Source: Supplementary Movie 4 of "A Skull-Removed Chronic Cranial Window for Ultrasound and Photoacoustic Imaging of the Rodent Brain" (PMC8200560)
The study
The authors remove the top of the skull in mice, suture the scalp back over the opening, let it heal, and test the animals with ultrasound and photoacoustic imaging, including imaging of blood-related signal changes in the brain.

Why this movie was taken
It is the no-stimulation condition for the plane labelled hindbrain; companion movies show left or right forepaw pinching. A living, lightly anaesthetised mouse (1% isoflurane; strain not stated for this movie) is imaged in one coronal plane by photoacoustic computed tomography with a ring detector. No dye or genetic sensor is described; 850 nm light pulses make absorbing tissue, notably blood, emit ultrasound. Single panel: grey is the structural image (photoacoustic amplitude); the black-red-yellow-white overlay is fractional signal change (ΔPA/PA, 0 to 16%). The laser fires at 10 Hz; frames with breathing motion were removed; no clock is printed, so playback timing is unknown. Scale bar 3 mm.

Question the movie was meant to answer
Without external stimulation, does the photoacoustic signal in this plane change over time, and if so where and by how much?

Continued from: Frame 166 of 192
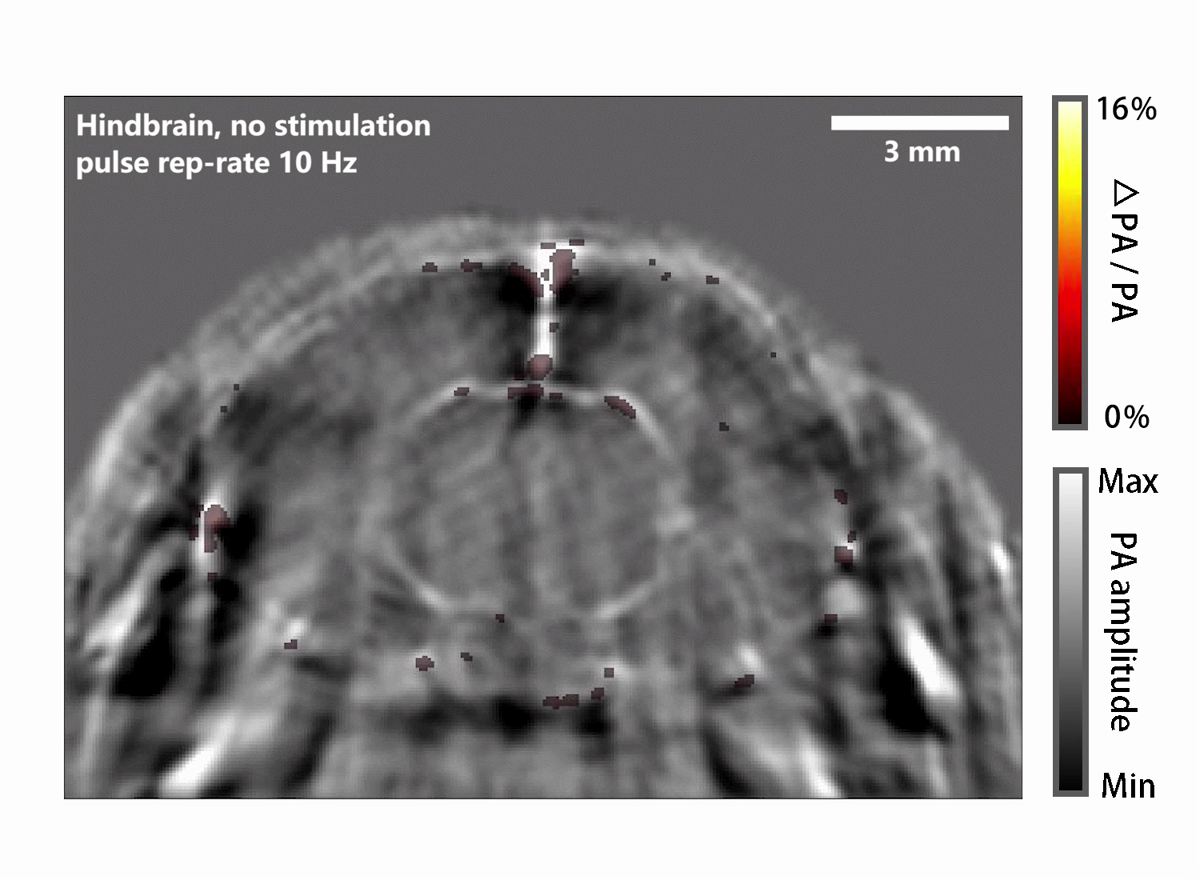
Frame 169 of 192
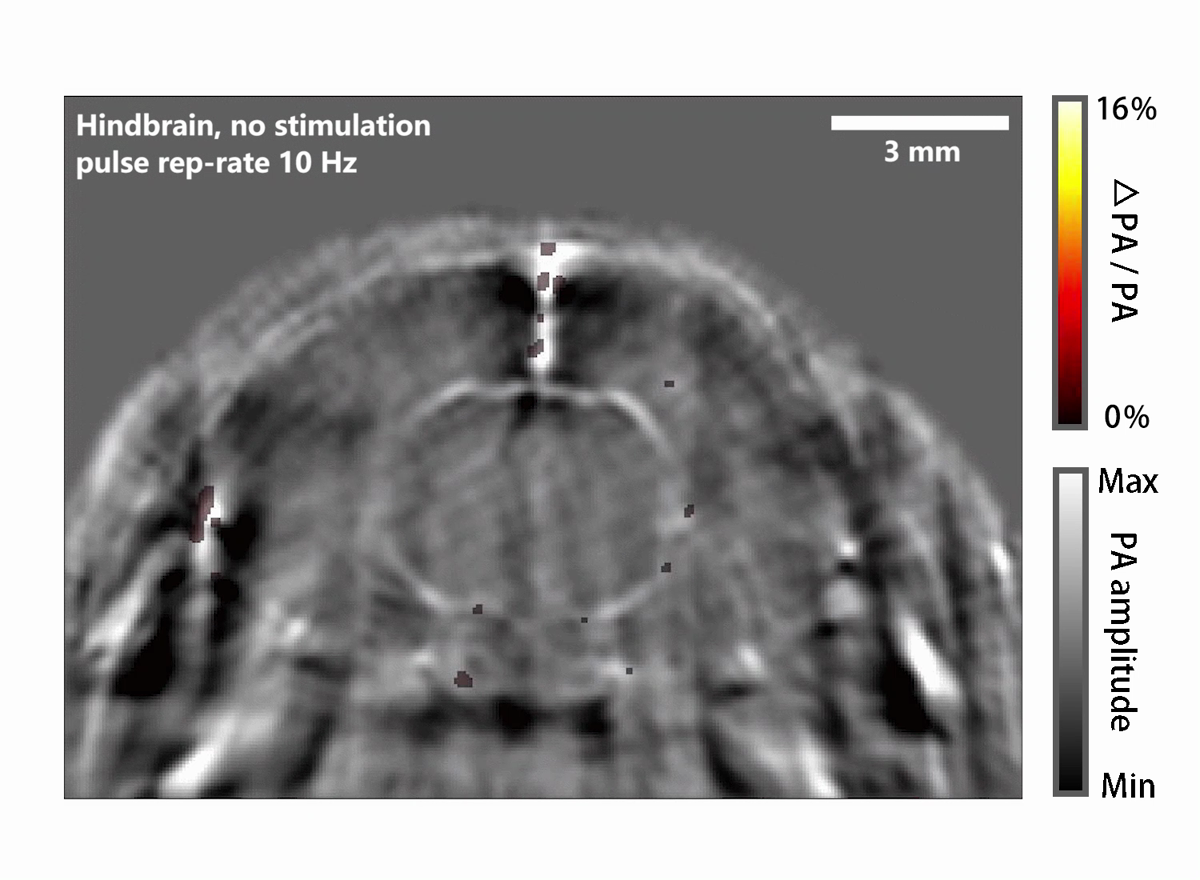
The unstimulated circulation has fallen back near reference, the broad rise having lasted a single map update. The scalp–brain border, upper pial arcs, rim junction and one side's lateral vessels are all below display again, and what remains is near 1% or less.

The low phase looks much like the previous one, and like the smaller layout seen near frames 59, 120 and 150: patches lie within the bright sinus, and the opposite lateral vessel carries signal along its outer edge rather than in its interior. Random noise would not readily repeat this. It suggests that the vessels take up a second, slightly different position or filling, but no heartbeat or breathing record shows what drives it. Small patches also sit on the midline vein's shaft and its side, so some sideways displacement or a change in vein filling may be involved. The far lateral vessel shows no matching outer-edge signal, so a sideways shift of the whole head is unlikely.

The few spots on the lateral and ventral rim of the core are isolated and probably noise. The core's interior stays clear, with no regional neurovascular response.

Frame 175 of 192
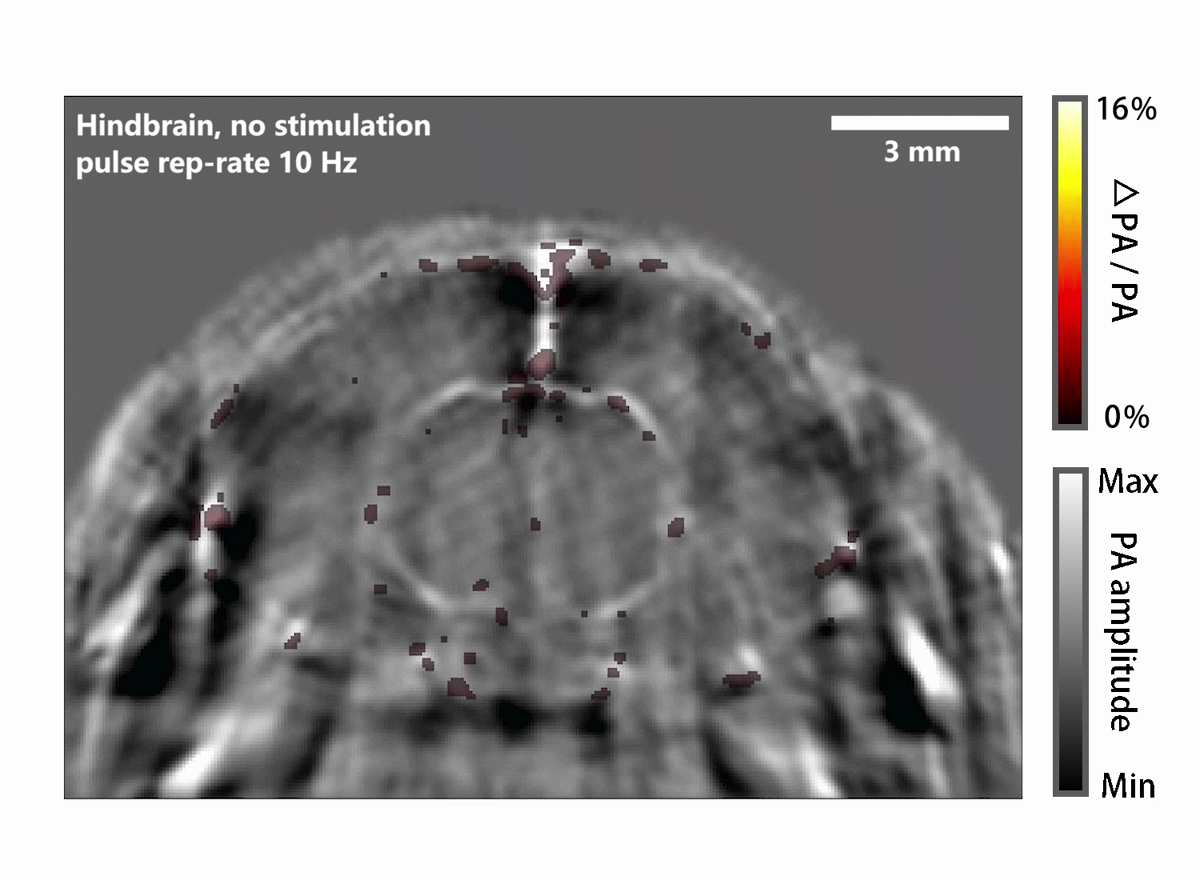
The unstimulated circulation enters another broad, weak rise, this time in visible stages. The sinus and adjoining scalp–brain border, the lower end of the midline vein, part of the upper rim and the lateral vessels on both sides rise first, while the earlier spots along the ventral rim and skull base vanish. The rise then widens to the rim junction, both lateral margins of the core and many skull-base sites, all still near the bottom of the 0–16% scale.

Strong absorbers lead and weaker ones follow, as expected if one shared change grows and carries more vessel edges over the display threshold. Small displacement or filling of the vessels remains the likeliest cause; this order need not mean that blood volume spreads outward.

The sinus signal has moved from its top and interior to its underside, and one lateral vessel now carries signal mainly in its interior, with some left on its outer edge. The broad layout thus replaces the smaller one rather than adding to it. The few core patches are isolated and give no sign of a regional neurovascular response.

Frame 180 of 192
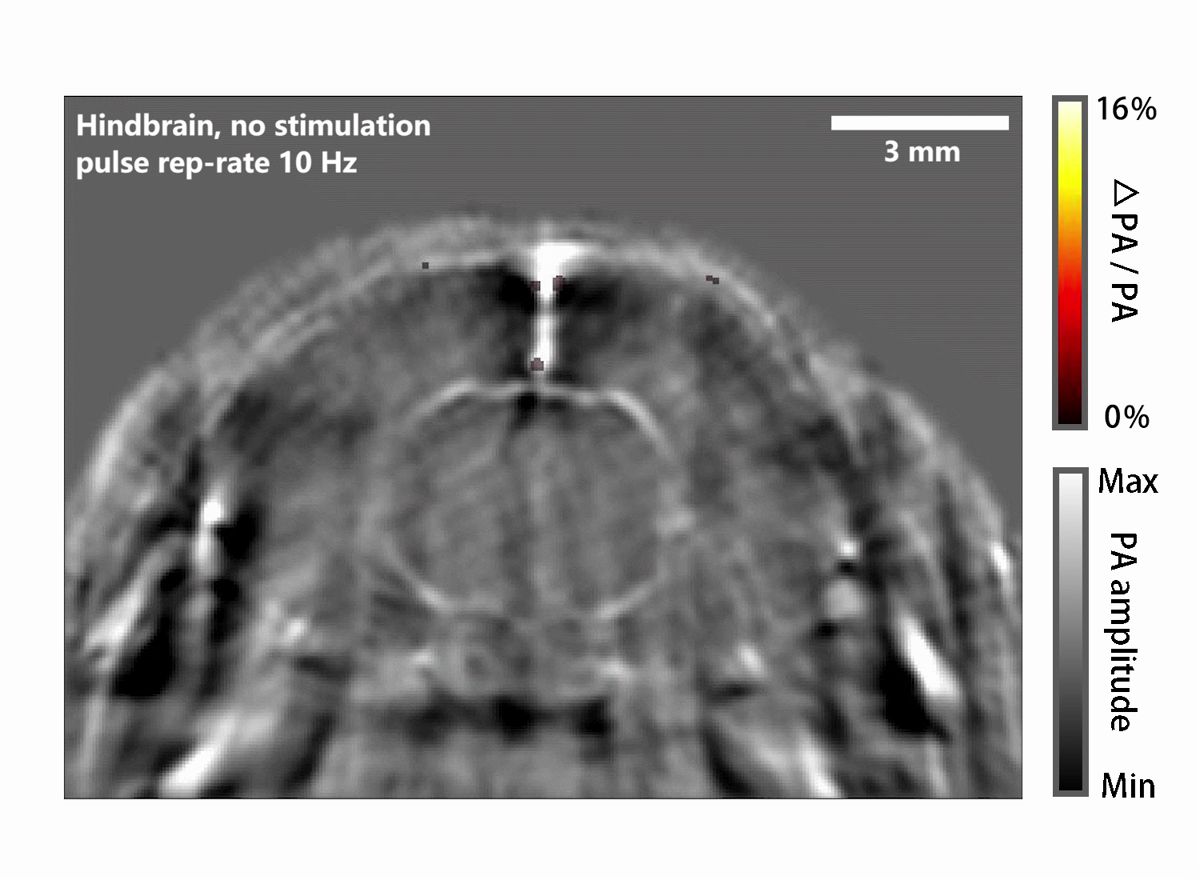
The unstimulated circulation falls back to near reference, reversing the last broad rise in two steps. After one unchanged frame, the rim junction, core margins, skull-base sites and scattered core patches drop out together. The sinus, adjoining scalp–brain border, lower end of the midline vein and both lateral vessels keep small patches. Then the lateral vessels and sinus interior clear too, leaving faint spots beside the base of the sinus, at the vein's lower end and on the scalp border.

Strong absorbers were first to rise and are last to fade, which fits one shared change crossing the display threshold, probably slight filling or displacement. The final spots flank the base of the sinus on both sides; a purely sideways shift should favour one edge, so slight filling may contribute, though spots this small could be noise.

This low phase is of the nearly empty kind also seen around frames 54, 78 and 87, without the outer-edge signal of frames 164 and 169. The vessels therefore pass through near-reference maps as well as the broad and the smaller layout. The core is now clear, with no lasting regional neurovascular response.

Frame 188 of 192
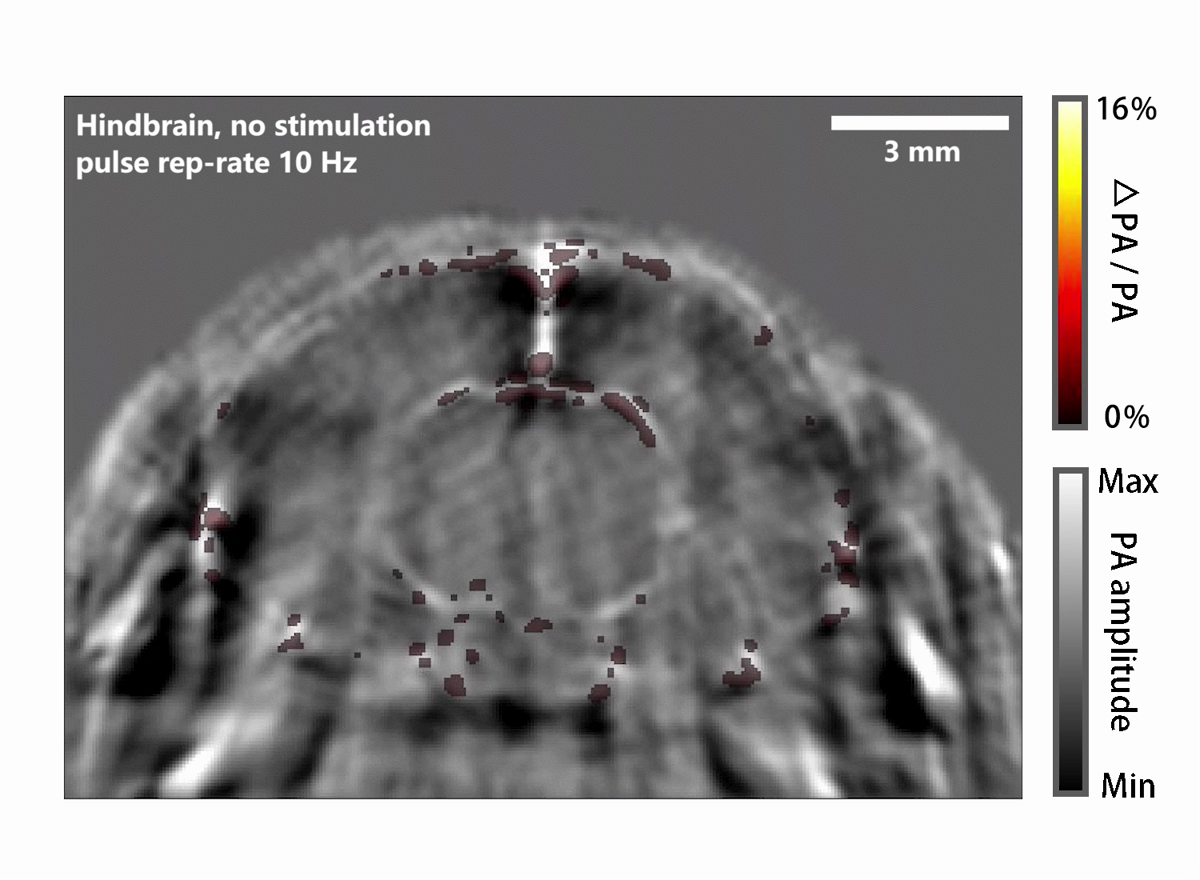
The unstimulated circulation goes through a moderate rise, a reorganised low phase and then a broad rise, still without a sustained regional response. First the sinus, the scalp border, the vein's lower end, the rim junction and both lateral vessels gain weak signal. Most of this then clears, while patches appear at the top of the sinus, along the vein's shaft and on one lateral vessel's outer edge. In the next map update, the shaft nearly clears and signal returns to the undersides of the sinus and scalp border, the pial arcs, both lateral vessels and many sites near the ventral rim and skull base.

The shaft and outer-edge pattern is the smaller layout again, and it comes between two maps of the broad layout, as at frames 164 and 169. Swapping between vertical and horizontal edges suggests displacement in more than one direction, perhaps driven by the pulse or residual breathing, with filling possibly contributing. A single laser-energy change would not explain the swap. All signals stay near the bottom of the 0–16% scale, and most of the core stays clear.

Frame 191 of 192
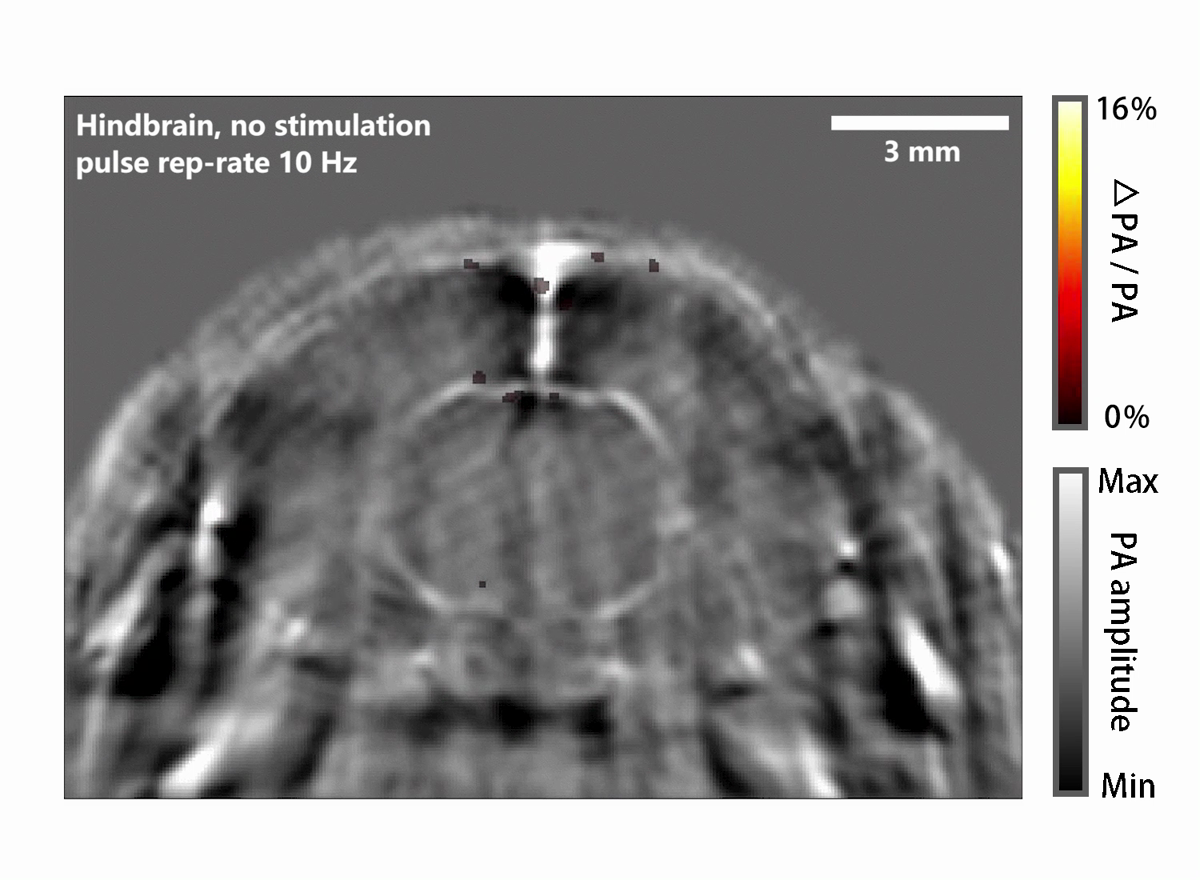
The broad rise of the unstimulated circulation gives way to the opening map in a single step. The small spots at the base of the sinus and its dark flank, on the scalp–brain border, at the rim junction and in the ventral core are those of frame 1, in the same places and with the same shapes. No other two separate maps with signal match this way, so the movie has probably returned to its first measurement, and the fall is not evidence that the vessels relaxed. How this last rise decayed is not recorded here.

Before that, the circulation moved irregularly among three conditions: a broad layout on the undersides of the sinus, borders and rim and on both lateral vessels; a smaller one on the sinus top, vein shaft and one vessel's outer edge; and nearly empty maps. "Near reference" means only that no rise is displayed: the scale starts at 0%, so decreases would be hidden.

Across the run, most displayed changes are well under 1% and the strongest stay below about 2%, mainly at large vessels and tissue borders. No lasting regional response appears in the core, though small or slow neurovascular changes cannot be excluded.

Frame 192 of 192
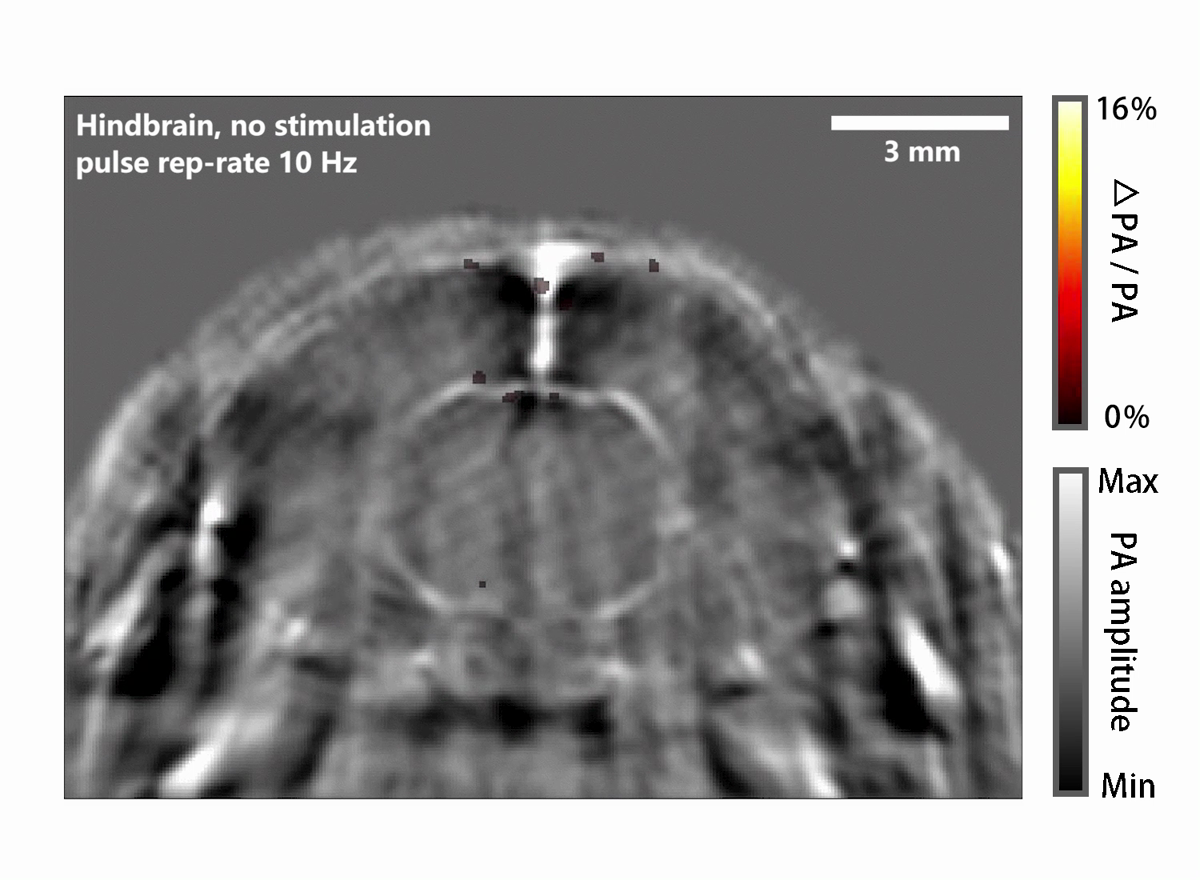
The unstimulated circulation shows no new state in this last frame, which holds the same copy of the opening map. The spots at the base of the sinus, on the scalp–brain border, at the rim junction and in the ventral core are unchanged. The frame therefore says nothing about whether the vessels have stopped pulsating, or about how the run physiologically ended.

For comparison with the paw-pinch runs, the measurements up to frame 190 set the background: brief rises below about 2% at vessels and edges, probably from slight displacement or filling, are not by themselves evidence of neural activation.

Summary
Haemoglobin in blood is the main absorber, so the plane maps the midline sinus and vein, pial vessels around the core and large lateral vessels. At 850 nm, more blood or more oxygenated blood should raise the signal. Neural activity can do this by dilating arterioles, but vessel pulsation and movement also change it.

Times are frame numbers, because no real clock is known; the map mostly updates every two or three frames. The unstimulated circulation begins with a few weak spots (frame 1), then moves irregularly among three conditions. Broad rises come near 21, 37, 48–53, 56, 70, 84, 89, 98, 109, 142, 161, 166, 175, 183 and 188, most lasting one or two updates. A smaller layout, on the sinus top, vein shaft and one lateral vessel's outer edge, appears near 7, 59–69, 120, 150–155, 164, 169 and 186. Other maps are nearly or wholly empty, as at 34, 43, 81 and 111. No lasting response fills the core.

Frames 191 and 192 carry the opening map again, so they do not show how the circulation ended. No other map with signal is repeated spot for spot, so the rest of the run does not look like a replay.

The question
Yes, the signal varies without stimulation. Most displayed changes are about 0.6–0.7% and the strongest about 1.6%, judged against the colour bar. They lie mainly at the sinus, midline vein, scalp–brain border, upper rim and lateral vessels, with smaller spots near the skull base. Core patches near 48 and a short row across the core near 128 each last one map update.

In the no-stimulation run of the midbrain plane, similarly weak rises recur at the sinus, vein and rim. In the right-forepaw run of this hindbrain plane, typical changes reach about 1–2% and the strongest nearly 7%, over an area up to about four times larger and mostly toward one side. That run also swings within single updates and favours vessels and borders, so size alone does not show that its signal is neural.

The movie answers where and roughly how much, but only partly how the signal changes over time. Playback timing, removed frames, hidden decreases and the display threshold limit it. It does not identify the cause.

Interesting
First, distant vessels rise together and fall within one or two map updates, without a regular rhythm. Cardiac pulsation is possible, but mice under isoflurane have a heart rate near 466 a minute [PMC11004241], too fast for 10 Hz sampling, and removed frames break up any rhythm. Residual breathing movement (near 104 a minute in the same study) is an alternative. Confidence is moderate for a shared cause and low for either driver. Raw, time-stamped data with ECG and respiration, sampled faster than the pulse, plus a laser-energy record, would test it.

Second, the broad rises favour the undersides of the sinus, scalp border, rim and skull-base structures, as a small dorsoventral shift would produce, while the smaller layout favours the outer edge of one lateral vessel with almost nothing on the other side. A sideways shift of the whole head would not do that; local movement or filling might. The grey image is fixed, so movement is inferred. The brain and vessels may move more freely without the skull. Confidence is moderate that two layouts exist, low to moderate for displacement. Ultrasound tracking of tissue motion, with intact-skull controls, and reanalysis after image registration would test it.

Third, the core stays quieter than its vascular rim. Its smaller vessels may pulsate less, isoflurane may suppress activity, or weak signals may fall below threshold. Confidence in the pattern is moderate, in any cause low. Unthresholded signed maps, several anaesthetic doses and multiwavelength imaging alongside electrical recordings would separate these.

